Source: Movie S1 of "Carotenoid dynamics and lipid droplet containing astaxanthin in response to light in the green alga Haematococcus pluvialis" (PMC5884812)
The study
The authors use time-lapse light microscopy, label-free hyperspectral imaging, fluorescence microscopy and electron microscopy to study pigments and lipid droplets inside living Haematococcus cysts and how they relate to light exposure.

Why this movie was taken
It is the basic live record of a green-red cyst cell (a non-flagellated cell holding both green chloroplast and red pigment) during strong light. Strain K-0084, no stain or label: colours are natural. Red to orange is the carotenoid astaxanthin; green is chlorophyll in the single large chloroplast. Single panel, bright-field colour camera, 100x objective, inverted microscope; the 12 V/100 W halogen lamp both images and irradiates the cell. Irradiation starts at time 0. The printed clock runs from 00:00 to 12:40, read as min:s, which over 39 frames is about 20 s per frame (the paper states 15 s intervals, so the exact interval is unsure). No scale bar is seen in the frames provided. Parts of other cells lie at the edges.

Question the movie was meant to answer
Does the distribution of the red pigment in the cell change under strong light, and if so where and how fast?

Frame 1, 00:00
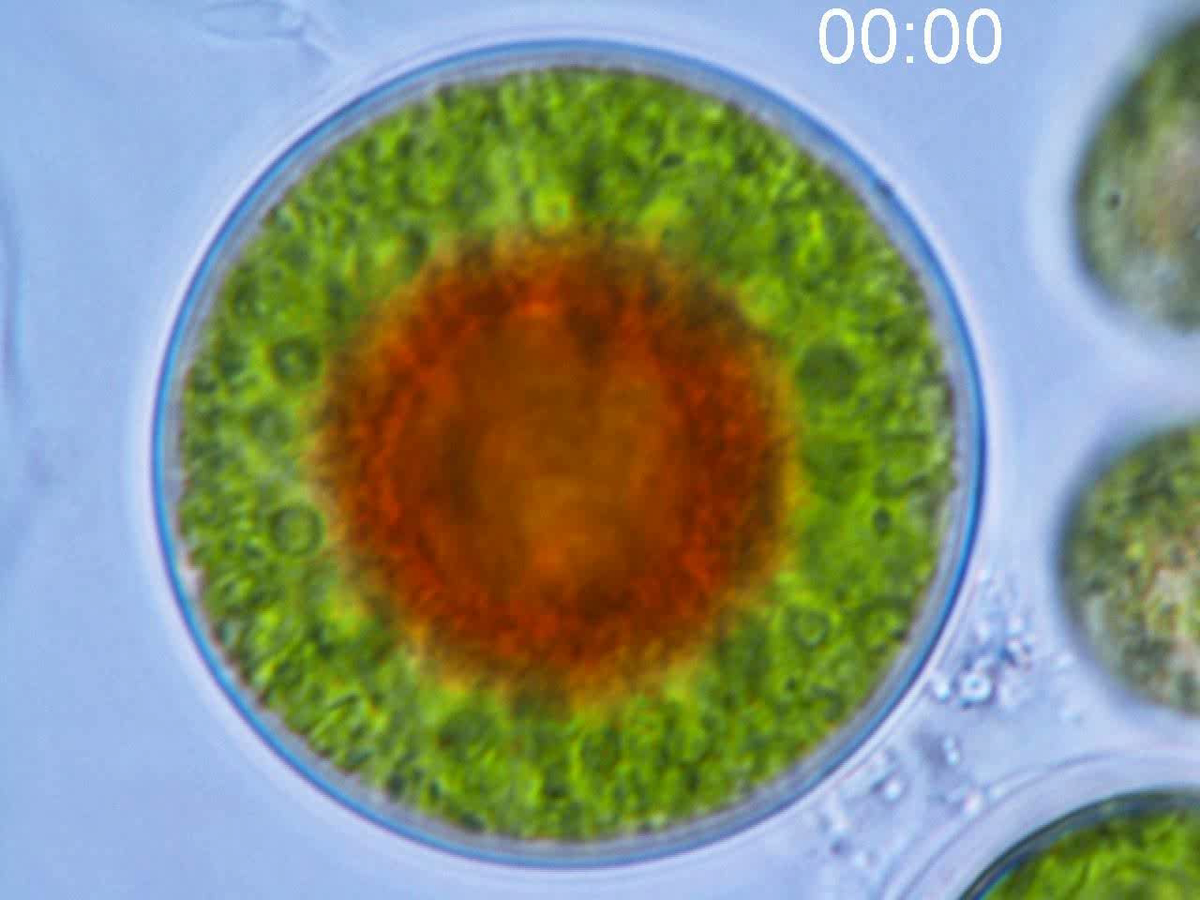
This cyst is a single resting cell that keeps its light-harvesting and light-screening pigments in separate compartments. Chlorophyll sits in one large chloroplast, which fills the periphery as a granular, lobed shell. The round bodies with distinct rims inside it are probably pyrenoids, the carbon-fixing centres, sheathed in starch. Astaxanthin lies outside the chloroplast, and other work places it, mostly as fatty-acid esters, in cytoplasmic lipid droplets. It absorbs blue-green light, so droplets lying between the lamp and the chloroplast can act as a sunscreen and lower the excitation reaching the photosystems.

At the onset of irradiation the cell is in its unshielded arrangement. Astaxanthin is gathered in a central mass spanning roughly half the cell's width, and the chloroplast lies exposed almost to the wall. The middle of the mass is paler than its rim, probably because the droplets surround the nucleus. Its ragged border suggests droplets already reach into gaps between chloroplast lobes. A faint dark fringe at the protoplast edge could be sparse cortical pigment or merely optical. The smooth wall and intact protoplast indicate a healthy cell.

The lamp now tests whether this store moves. New astaxanthin generally takes hours to days to accumulate, so spread within minutes would point to droplet relocation.

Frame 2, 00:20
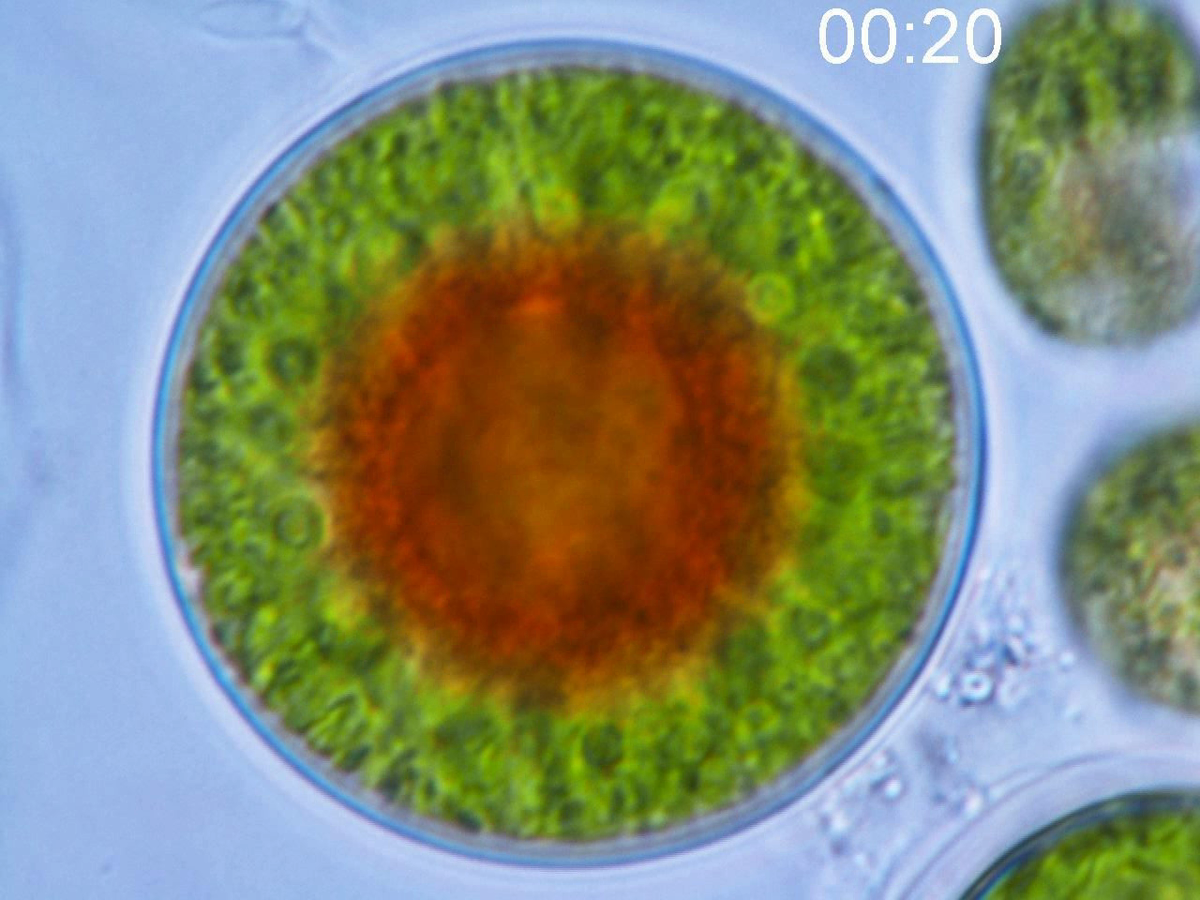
The cyst is probably already starting to move astaxanthin outward after about 20 s of strong light, but only at the border of the store. The chloroplast next to the central mass warms faintly in tint on every side, while the mass itself keeps its overall width, pale middle and dense rim, and the outer chloroplast stays unshielded. A start this early, all round the store at once, would mean that the cell needs little time between sensing the light or its photosynthetic consequences and releasing droplets. One interval cannot identify the signal, and the shift is small enough that its reality rests on whether it continues.

The chloroplast holds its architecture: most of the larger round bodies, the probable pyrenoids, keep their places. Finer granules look different, and one ringed body beside the pigment mass is sharper, which could reflect small organelle movements or a slight focus shift.

The clearest movement is outside the cyst: one neighbouring cell has shifted closer while the others stay put. It may be swimming or drifting; no flagella are resolved, so its movement says nothing about the cyst's light response.

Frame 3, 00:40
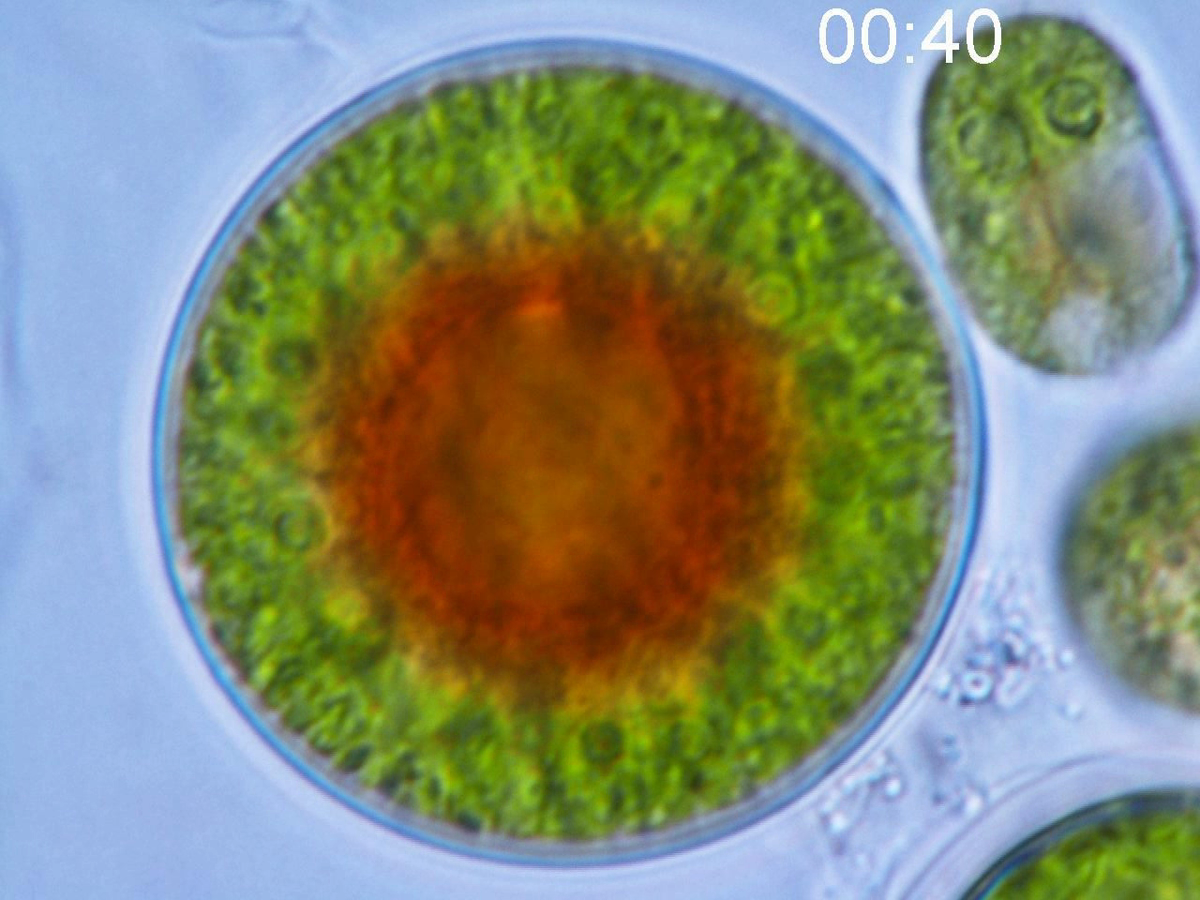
The cyst continues to release astaxanthin from the border of its store after 40 s of strong light. The tint in the chloroplast just outside the mass has deepened again on all sides, by about as much as in the first 20 s, so the early change is a steady process and not a focus flicker. Droplets are probably entering the gaps between the nearest chloroplast lobes, including beside the ringed body at the mass's edge. The dense rim itself has not yet paled measurably and the peripheral chloroplast is still almost unshielded, so the amount moved is small compared with what is stored. Any lag before transport begins must be shorter than about 20 s.

The mobile neighbour has turned or drifted up against the cyst wall and come into focus, showing a different pigment state. It has two clear ringed bodies, probably pyrenoids, in a green chloroplast, a pale region that may be vacuole or nucleus-containing cytoplasm, and only thin orange strands in its interior. It is probably a less encysted cell with little astaxanthin stored, so it has far less screen to deploy than the cyst.

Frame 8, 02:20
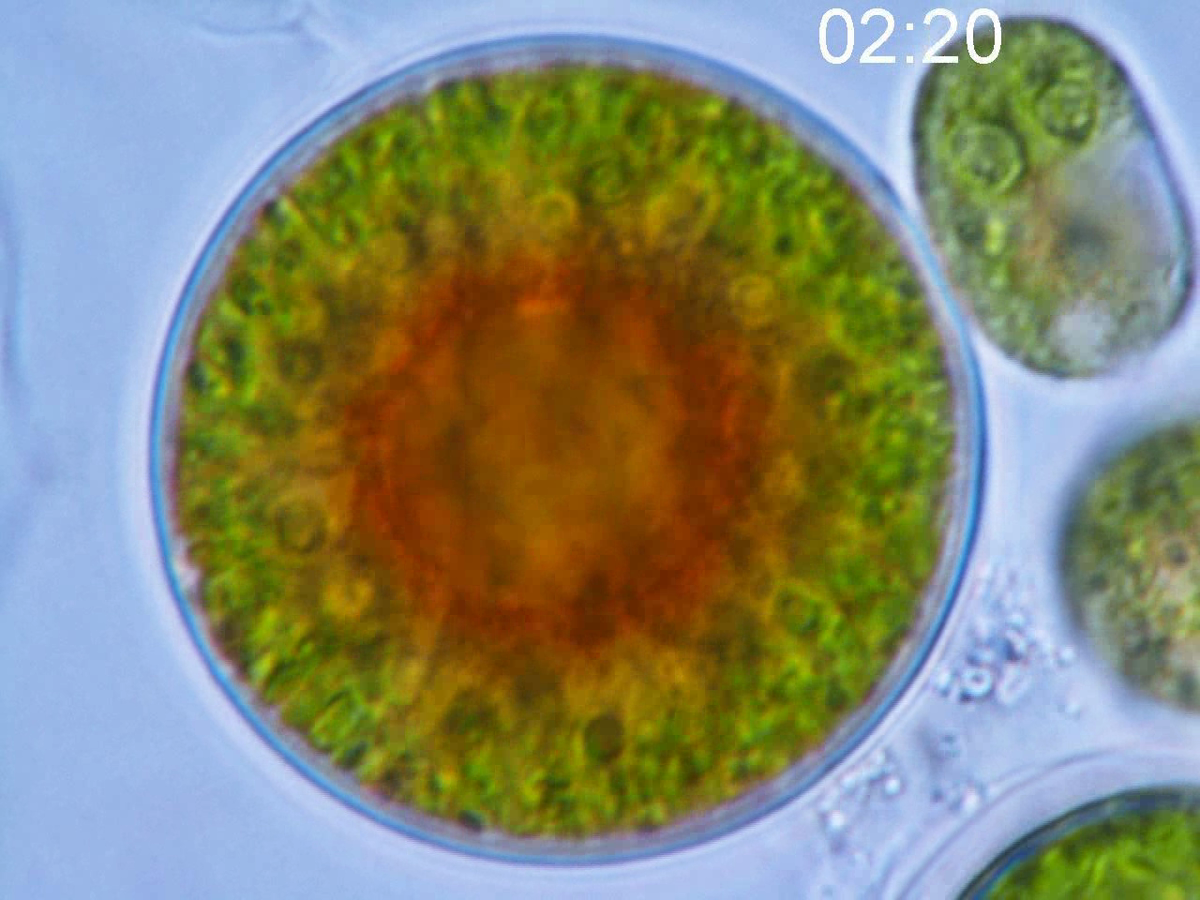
The cyst is now exporting astaxanthin from its central store well into the chloroplast, too fast for the hours-to-days course of new accumulation, so existing droplets are probably moving. The amber halo that began at the store's border widens outward without a pause: the innermost chloroplast reaches its full tint by about 02:00, the middle of the chloroplast is well advanced at 02:20, and the outer part has only begun to change. The dense mass loses its sharp border and its rim pales by about a tenth. This inside-to-outside order is what transport from a central source would give.

The probable pyrenoids largely keep their places while turning amber, so pigment is passing over and around a mostly stationary chloroplast. The uneven, patchy front suggests droplets threading cytoplasmic channels between its lobes, perhaps along the cytoskeleton. Individual droplets are not resolved.

Reddish flecks strengthen along the protoplast edge, especially by 02:00-02:20, although green chloroplast still separates them from the main front. Some pigment may have arrived through the cortex or channels outside the focal plane. The inner chloroplast is gaining a screen first, while the wall and cell size have hardly changed.

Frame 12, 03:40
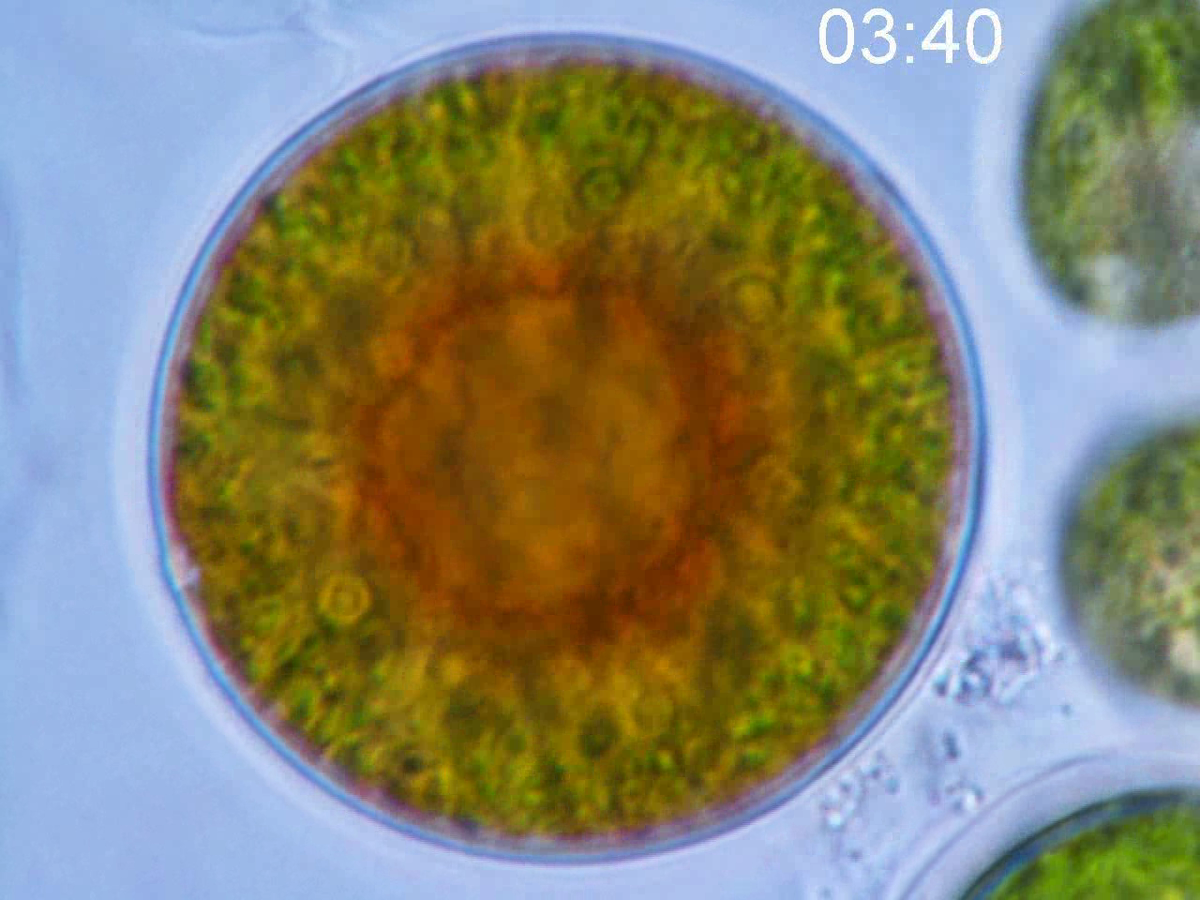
The cyst is now extending its screen toward the outer chloroplast and starting to line its own edge with pigment. Chloroplast that was clear green at 02:20 turns olive-amber; the inner and middle parts are covered, while the outermost part is still only partly masked and keeps green patches. The central store pales and its dense rim thins and breaks up. Loss at the centre alongside gain outside supports relocation of existing astaxanthin. Neighbouring cells stay green under the same lamp, which argues against a camera colour drift.

The flecks at the protoplast edge merge, gradually from about 03:00, into a nearly continuous reddish line, making cortical pigment more likely than an optical fringe. Droplets are probably collecting in the thin cytoplasm between chloroplast and plasma membrane. Because bright-field sums the cell's depth, some amber may come from droplets spreading over its upper and lower surfaces as well as through channels.

Several probable pyrenoids hold position, so the chloroplast is being covered without being displaced. The astaxanthin-poor neighbour rests against the cyst until 03:20 and has pulled back by 03:40.

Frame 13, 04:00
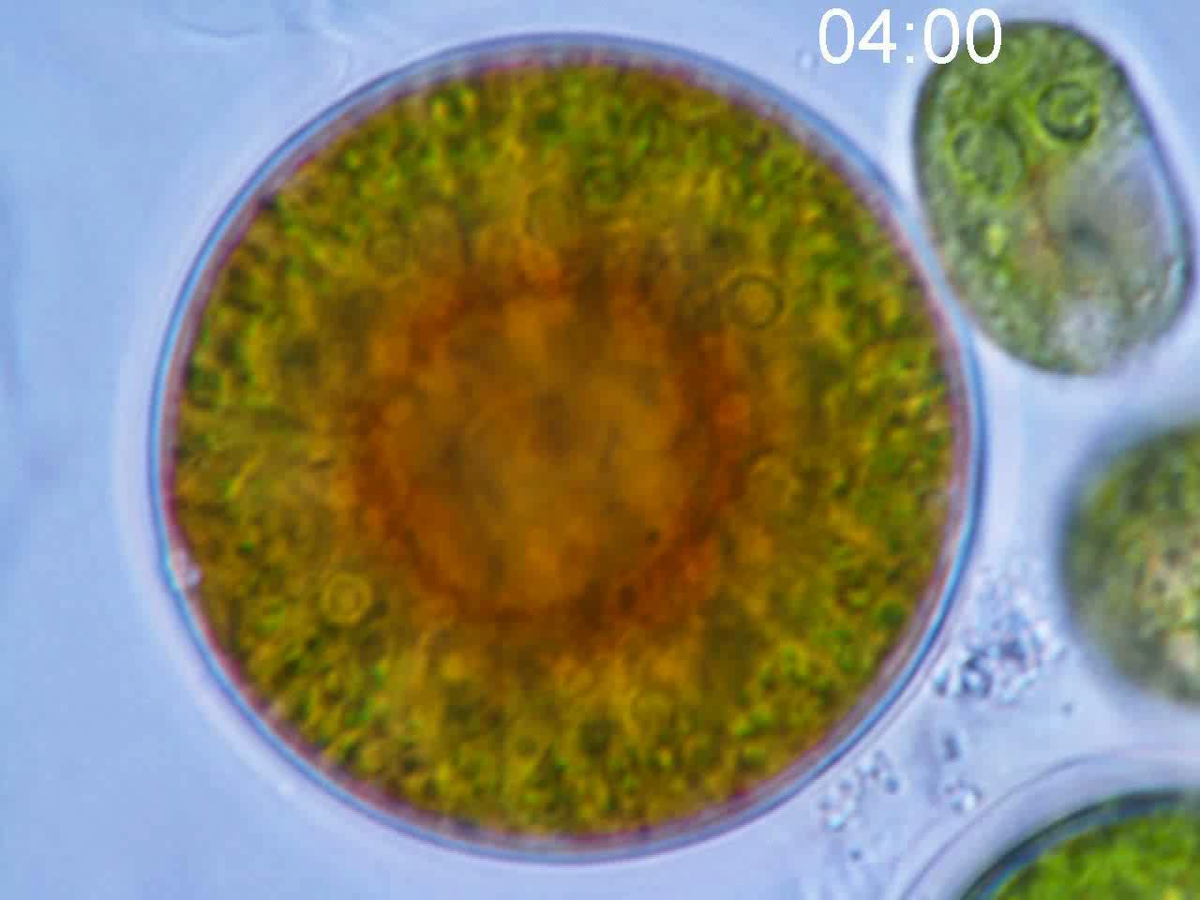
The cyst keeps exporting astaxanthin over these 20 s at about the same pace as before. The step is hard to see because pigment is already spread through the cell's depth, but the store's rim pales by about 3%, as it did in the preceding intervals, and the outer chloroplast and cortical line each gain a little. The unchanged pace gives no sign that the droplet supply or the signal driving it is running down. One probable pyrenoid beside the store sharpens in place, more likely from a slight focus change than from movement, so the chloroplast still appears anchored.

The most obvious movement is again the mobile neighbour's: having pulled back at 03:40, it returns to the cyst wall and comes into focus. Its two ringed bodies and pale region identify it as the cell seen there from 00:40 to 03:20. Its chloroplast is still green, and astaxanthin is still limited to thin interior strands. With so little stored pigment, it probably cannot build a comparable screen, although its light exposure may have differed as it moved. The cyst's wall shows no dent where they meet.

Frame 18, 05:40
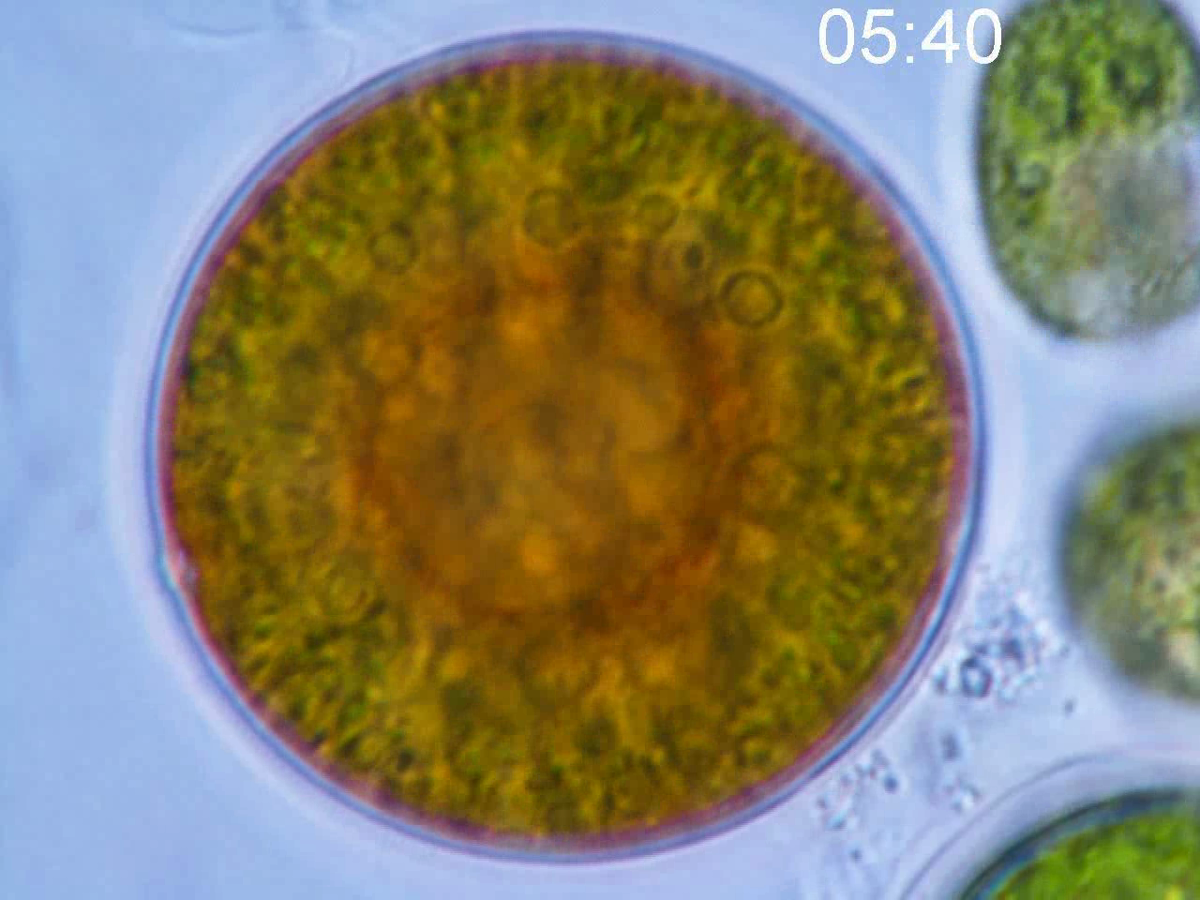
The cyst is still exporting astaxanthin, at much the same pace as before. The central store fades and the remaining arcs of its dense rim become diffuse, with only a slight narrowing; more than half of the rim's initial excess over the chloroplast has now gone. It is therefore mainly thinning out in place, probably as droplets leave on many sides at once. Outside it, the remaining green patches shrink into olive-amber, more gradually than between 02:20 and 03:40, because most of the chloroplast is already covered.

The clearest gain is now at the cortex, where the thin reddish line gradually becomes a thicker, almost unbroken band just inside the wall. Because it thickens while the wall hardly changes, it is mainly pigment, though focus may add a little. Droplets have probably reached the end of their path and are packing against the plasma membrane, shielding the chloroplast from the side as well.

The probable pyrenoids stay in place, some sharper through focus. The astaxanthin-poor neighbour stays green beside the cyst until 05:20, then moves away, further evidence against colour drift.

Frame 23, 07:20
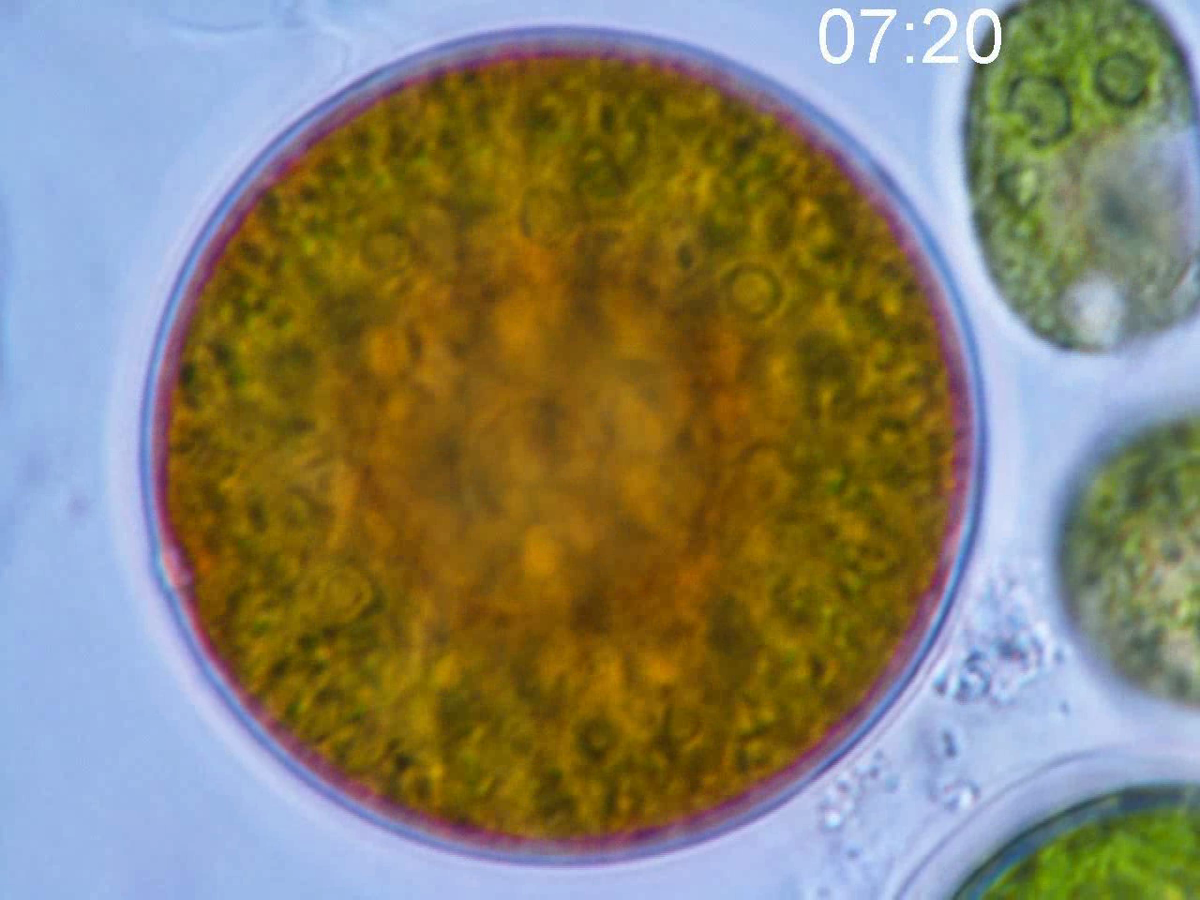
The cyst is evening out its astaxanthin: its chloroplast cover is nearly complete, while the store goes on emptying. The store's outline is still traceable, but the arcs of its rim break into diffuse orange patches. What is left of the central excess is this faint ring; the pale middle, possibly the nuclear region, now looks lighter than the chloroplast around it. Droplets probably continue to leave from many points, somewhat more slowly as the dense store is depleted.

At the cortex, the pigment band becomes denser and more continuous, while the remaining green in the chloroplast dulls a little further. The cortex therefore still seems to receive droplets, although small focus shifts also alter its sharpness. The cell outline has begun to enlarge: the wall now spans about 1.5% more than at 00:00. Slight swelling or flattening of the cell could therefore add to the paling at its centre. Several probable pyrenoids stay recognisable in place, so the chloroplast remains anchored as its screen is refined.

The astaxanthin-poor neighbour with two ringed bodies stays close by and comes into sharper focus. It stays green, again showing that the cyst's change is its own.

